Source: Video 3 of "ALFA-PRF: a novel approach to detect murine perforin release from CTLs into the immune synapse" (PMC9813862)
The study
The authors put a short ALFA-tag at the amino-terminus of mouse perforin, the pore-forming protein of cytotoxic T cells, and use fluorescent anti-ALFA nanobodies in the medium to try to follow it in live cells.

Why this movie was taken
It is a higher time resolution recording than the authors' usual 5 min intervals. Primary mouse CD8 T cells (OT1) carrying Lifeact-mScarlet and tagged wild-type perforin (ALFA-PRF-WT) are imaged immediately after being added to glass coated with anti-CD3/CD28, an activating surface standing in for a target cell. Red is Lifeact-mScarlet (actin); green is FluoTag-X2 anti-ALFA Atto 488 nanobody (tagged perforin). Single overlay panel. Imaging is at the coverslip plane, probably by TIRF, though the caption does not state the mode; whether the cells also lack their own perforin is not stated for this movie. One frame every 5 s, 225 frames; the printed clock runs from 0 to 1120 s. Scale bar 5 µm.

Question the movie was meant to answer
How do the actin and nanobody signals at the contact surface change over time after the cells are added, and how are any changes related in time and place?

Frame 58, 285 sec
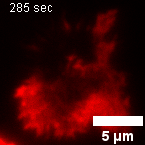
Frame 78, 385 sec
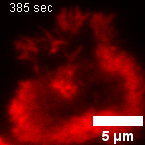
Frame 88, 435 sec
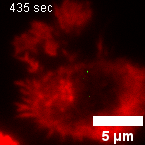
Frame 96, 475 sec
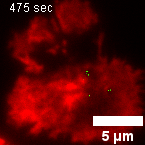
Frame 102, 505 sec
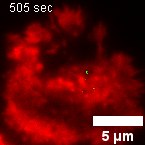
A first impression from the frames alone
The zone that peeled off at about 280 s stays nearly actin-free for the rest of the movie, though actin repeatedly regrows around it. The upper side of the synapse is lost in about 10 s without a visible inward sweep of actin. Other parts of the footprint later empty and refill several times, but most of this zone stays dark to 1120 s, even when a ring nearly or fully encloses it (690 and 830 s). Its lower border stays near the line of the bent filaments that appeared just before the peel at 275-285 s. A persistent local hole in an otherwise restless contact suggests lasting local memory, not another actin clearing. Inferred causes are ligand stripped from the glass by the detaching membrane, a stable membrane vault over the glass, or a rigid organelle holding the cortex away. Alternatively, two cells may abut around bare glass.

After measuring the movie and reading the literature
A hole left after a T cell peels
One killer T cell peeled part of itself off the glass and later regrew around that area but left a small hole in its actin to the end of the movie; much of that hole had already lost its actin a minute before the peel, so the peel did not by itself make it.

What the claim most needs, a membrane or ligand label, does not exist here, so the cause is untested. The evidence is one peel in one cell.

This killer T cell does keep a dark patch in its upper contact from the peel to the end, but the first reader's account of its origin is wrong. The patch covers about 9-10 µm² and holds its place while actin around it comes and goes. It stays dark when the pads nearly enclose it, at 690 and 830 s. Before about 600 s it is not empty; filaments and puncta cross it. How much more often the rest of the contact refills depends on threshold, from no difference to six-fold. Drift and duplicate frames are excluded.

The patch's median fell from 132 at 185 s to 23 at 220 s, an ordinary clearing a minute before the peel. At 280-290 s the cell lost the surrounding ring, leaving fine radial threads. From 345 s pads grew at the old rim and merged. Former ring was later reoccupied over 86-89% of its area, already-cleared pixels over 17-25%. Peeling alone therefore did not forbid regrowth.

Could this be geometry, since a rim growing inward leaves a gap? Largely yes. Depth from the old rim predicts reoccupation well on its own (AUC 0.83-0.90). At matched depth, cleared pixels still refilled less, 16-19% against 48-64%, but prior clearing added little prediction, and some deep bins showed no difference or the reverse. Depending on threshold, 11-52% of the hole had not cleared before the peel.

I favour partial detachment with regrowth along the old rim. That the threads are retraction fibres guiding it is inferred. Nanobody signal almost entirely avoids the patch and gathers in a second clearing. Residual glow weakly favours raised membrane or cell body overhead, without separating vault, bare glass and attached membrane. Two cells are unlikely.

None of five other movies shows the same event. Video_1 has a loose relative, a vacated patch with perforin dots, but its surround fades too; the rest are weak negatives.

The source paper prints this cell in Fig. 3C with the zone unremarked; Fig. 4 and Supp Figs 1, 2, 4, 5 and 6 add nothing. The nearest paper opened, PMC4448150, reports clearing with recovery by 15 min; footprint memory through retraction fibres is known in dividing cells (PMC7614879). What remains new is small: an old clearing left empty inside a regrown T cell contact, seen once.

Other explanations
(a) Simple continuation of the ordinary central clearing with membrane attached (about 22%). For: much of the zone was already cleared. Against: the hole excess is 9.2 before the peel and about 5 after, and the ring around it was lost. 
(b) Anti-CD3/CD28 stripped from the glass (about 6%). Against: ring area that peeled at the same moment was reoccupied 86-89%. For: stripping confined to the old centre would fit the depth-matched difference and is not excluded. 
(c) Rigid organelle or stable vault (about 8%). For: small residual glow, steady outline. No organelle or membrane label. 
(d) Two cells abutting round bare glass (about 4%). Against: one contact at 60 s, one ring at 95 s and at 235-255 s, pads inside the old footprint. For: bilobed outline at 185-215 s. 
(e) Drift, duplicated frames, focus or display: first two excluded by measurement; focus judged by eye from sharp neighbouring actin; saturation limits intensities, not the hole.

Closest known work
Nearest: PMC4448150 (opened, passages): CTLs on anti-CD3 glass clear central actin before secretion and recover it by 15 min. Same clearing; left as new: a first clearing that, after a partial peel, stays empty to 1120 s while the contact regrows round it and a second clearing receives the perforin.
PMC7614879 (opened, passages): retraction fibres give dividing epithelial cells a footprint memory and guide respreading. Same kind of rim-guided regrowth; different cell type, no persistent hole. 
PMC7049817 (opened, passages): T cell synapses break symmetry with fluctuating lamellae; no hole described in passages read. 
PMC7519227 (search result only): NK secretions located after cell removal.

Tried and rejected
Peel as sole cause of darkness: rejected. Whole peeled zone staying dark: rejected. Old clearing as independent cause, beyond depth: partly survives matching, little added prediction. Bare glass v membrane by glow model: indecisive (R² 0.49; small excess). Drift and duplicates: excluded. Repeats in Videos 2, 4, 6, 7: by eye, inconclusive. Literature searches for ligand stripping, and for holes or apertures: no matching paper seen.

